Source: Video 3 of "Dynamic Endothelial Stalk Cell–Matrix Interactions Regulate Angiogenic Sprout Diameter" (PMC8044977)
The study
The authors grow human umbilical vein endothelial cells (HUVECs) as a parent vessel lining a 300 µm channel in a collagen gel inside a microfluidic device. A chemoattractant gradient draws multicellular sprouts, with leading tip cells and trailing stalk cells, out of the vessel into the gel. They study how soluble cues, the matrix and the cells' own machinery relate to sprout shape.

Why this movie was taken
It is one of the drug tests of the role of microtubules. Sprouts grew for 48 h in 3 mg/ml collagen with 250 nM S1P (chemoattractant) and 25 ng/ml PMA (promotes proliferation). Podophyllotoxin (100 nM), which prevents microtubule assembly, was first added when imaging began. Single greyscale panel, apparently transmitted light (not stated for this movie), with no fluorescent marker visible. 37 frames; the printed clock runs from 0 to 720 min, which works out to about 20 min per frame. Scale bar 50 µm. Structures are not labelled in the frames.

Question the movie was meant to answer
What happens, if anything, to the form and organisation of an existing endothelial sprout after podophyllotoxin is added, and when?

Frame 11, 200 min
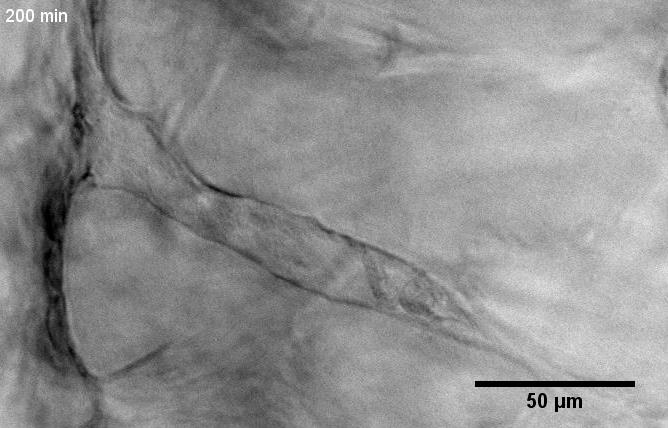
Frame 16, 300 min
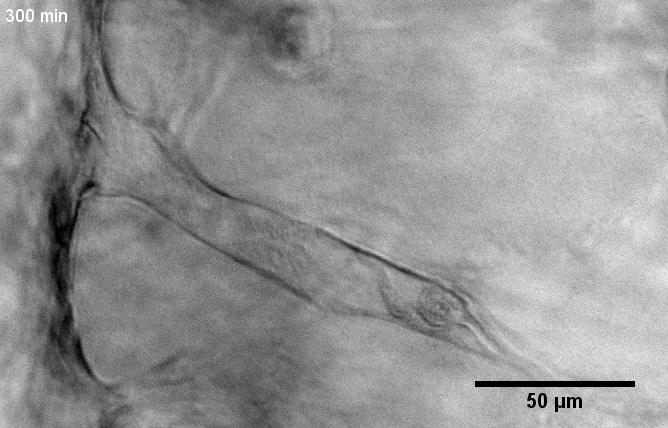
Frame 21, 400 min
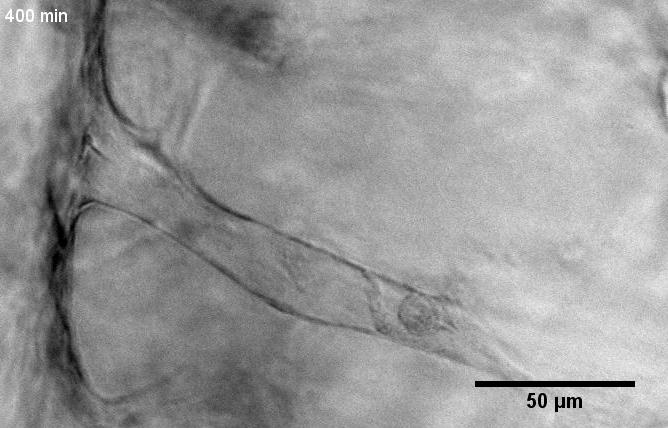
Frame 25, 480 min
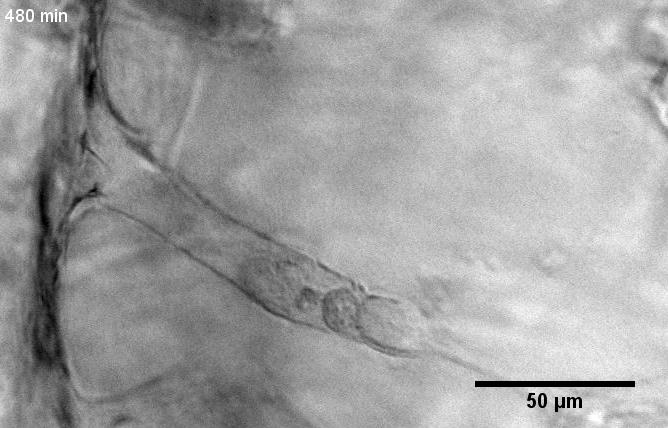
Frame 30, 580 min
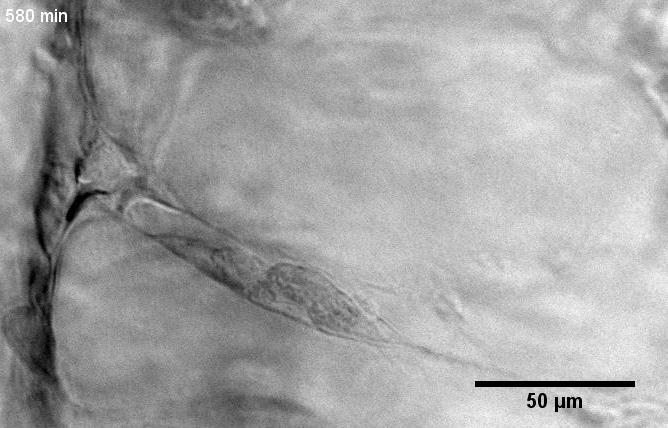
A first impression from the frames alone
The probable tip nucleus slips abruptly rearward before the tapered front is lost. Seen: the granular oval body slides toward the vessel, with about 15 µm of its travel between 420 and 440 min. The front still tapers at 440 min. A dome is only faint at 460 min and well rounded by 480 min. Inference: what fails first may be nuclear positioning along the cell axis rather than distal adhesion. A sudden step after about 7 h of slow change looks more like release of a restraint than steady shortening. Microtubules and their motors are known to position nuclei, but the nucleus and tubulin are unlabelled here.

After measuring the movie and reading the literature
Tip cell body jumps back, then front rounds
In the one sprout filmed with a microtubule-blocking drug, the granular body of the leading cell jumped about 13 µm toward the vessel within one 20-minute interval some seven hours after drug addition, while a thin tail still pointed forward, and a round dome was plain at the front 40 minutes later.

Two limits come first. This is one event in the only podophyllotoxin sprout available, and the cause cannot be tested because nothing is labelled. The same jump did not occur in the one nocodazole tip cell, whose round body was tracked and stayed almost in place.

The jump itself is real. The granular body of the leading cell moved 48 px (15 µm) toward the vessel between 420 and 440 min. The gel ahead drifted about 6 px the same way, leaving about 13 µm, against 1-2.5 µm in neighbouring intervals. Stalk and vessel patches moved 0-10 px and contrast was flat, so drift, refocus or splicing do not explain it. It was not a step from rest: the body had crept about 8 µm over the preceding 80 min.

The stated order holds in part. At 440 min a lower taper and thin tail still point forward, and a dome is faint at 460 and plain at 480 min. A dome detector was clear only at 480 min, so it does not prove absence at 440. The front was also changing: its dark upper contour was lost in the same interval, and forked strands ahead of the body had faded by 380-400 min. Twenty-minute frames cannot order these within the step.

Did a nucleus slip inside the cell? Probably not, but this is not settled. Dark material behind the body shifted with it, leaving a gap of 41 px after 31-45 px before. However, that material changed from a curtain across the sprout to a short hook, so its identity is uncertain. The body itself is not shown to be a nucleus. The tail persisting to about 580 min agrees that the outermost attachment was not lost first.

The best explanation, inferred, is contraction and rounding of the cell body followed by a bleb-like dome. Gel ahead converged slightly on the vessel, but on few usable matches. The nearest opened paper shows endothelial cells contracting and blebbing through GEF-H1, Rho and ROCK after microtubule loss, within minutes rather than seven hours. What is left as new is the stepwise jump in a 3D tip cell, seen once.

The source paper says only that podophyllotoxin sprouts disassemble into individual cells; Figures 4, 5 and 6 do not show this experiment. Faster, labelled imaging of many sprouts is needed.

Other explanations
1. Nucleus released first, as the reader proposed (about 18%). For: one large step; tail persists; material behind changed form. Against: body unlabelled; front contour changes in the same interval; creep precedes; no jump with nocodazole (1 cell).
2. Partial front adhesion lost first (about 20%; overlaps the main reading). For: forked strands fade by 380-400 min, before the jump. Against: tail remains; gel ahead moves toward the vessel rather than recoiling outward. Focus could explain fading strands.
3. Mitotic arrest, rounding or early death (about 5%). For: drug arrests mitosis; body becomes sharp and round. Against: no chromosome figure visible; other cells also round by 600-720 min.
4. Drift, refocus or splice (under 2%): drift gives about 6 of 48 px; contrast and continuity normal.

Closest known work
Nearest: PMC7339229 (opened, passages). A microtubule-depolymerising agent makes endothelial cells contract within 5 min, then bleb, via GEF-H1/Rho/ROCK/MLC2 and FAK. Same: drug class, contraction then blebs. Differs: 2D-type cultures, fast small blebs, no sprout. Left as new: a stepwise rearward jump of a tip cell body in 3D, seen once.
PMC5803861 (opened, passages): plocabulin makes HUVEC retract, round and bleb, and breaks preformed tubes on Matrigel; no single-cell sequence.
PMC10059686 (opened, passages): SUN1 loss makes HUVEC sprouts retract with raised contractility and GEF-H1-dependent junction defects; no nuclear displacement in passages read.
PMC5898915 (opened, passages): CAMSAP2 microtubules needed for endothelial polarity in 3D; depletion, not acute collapse.
PMC5893312 (opened, passages): nocodazole slows 3D cancer cell migration and alters protrusions.
PMC2705188 (abstract only): microtubule loss causes contraction through RhoA.

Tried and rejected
Template tracking lost the body at the step; replaced by Hough plus eye. Axis kymograph swamped by the scale bar. Dome detector separates frame 25 only. Many gel-grid matches under 0.6 were ignored. Rear-structure blob detector is unreliable after the step (shape change seen). The automatic nocodazole scale-bar reading failed, so that movie is given in pixels. Drift, refocus and splicing tested and rejected.

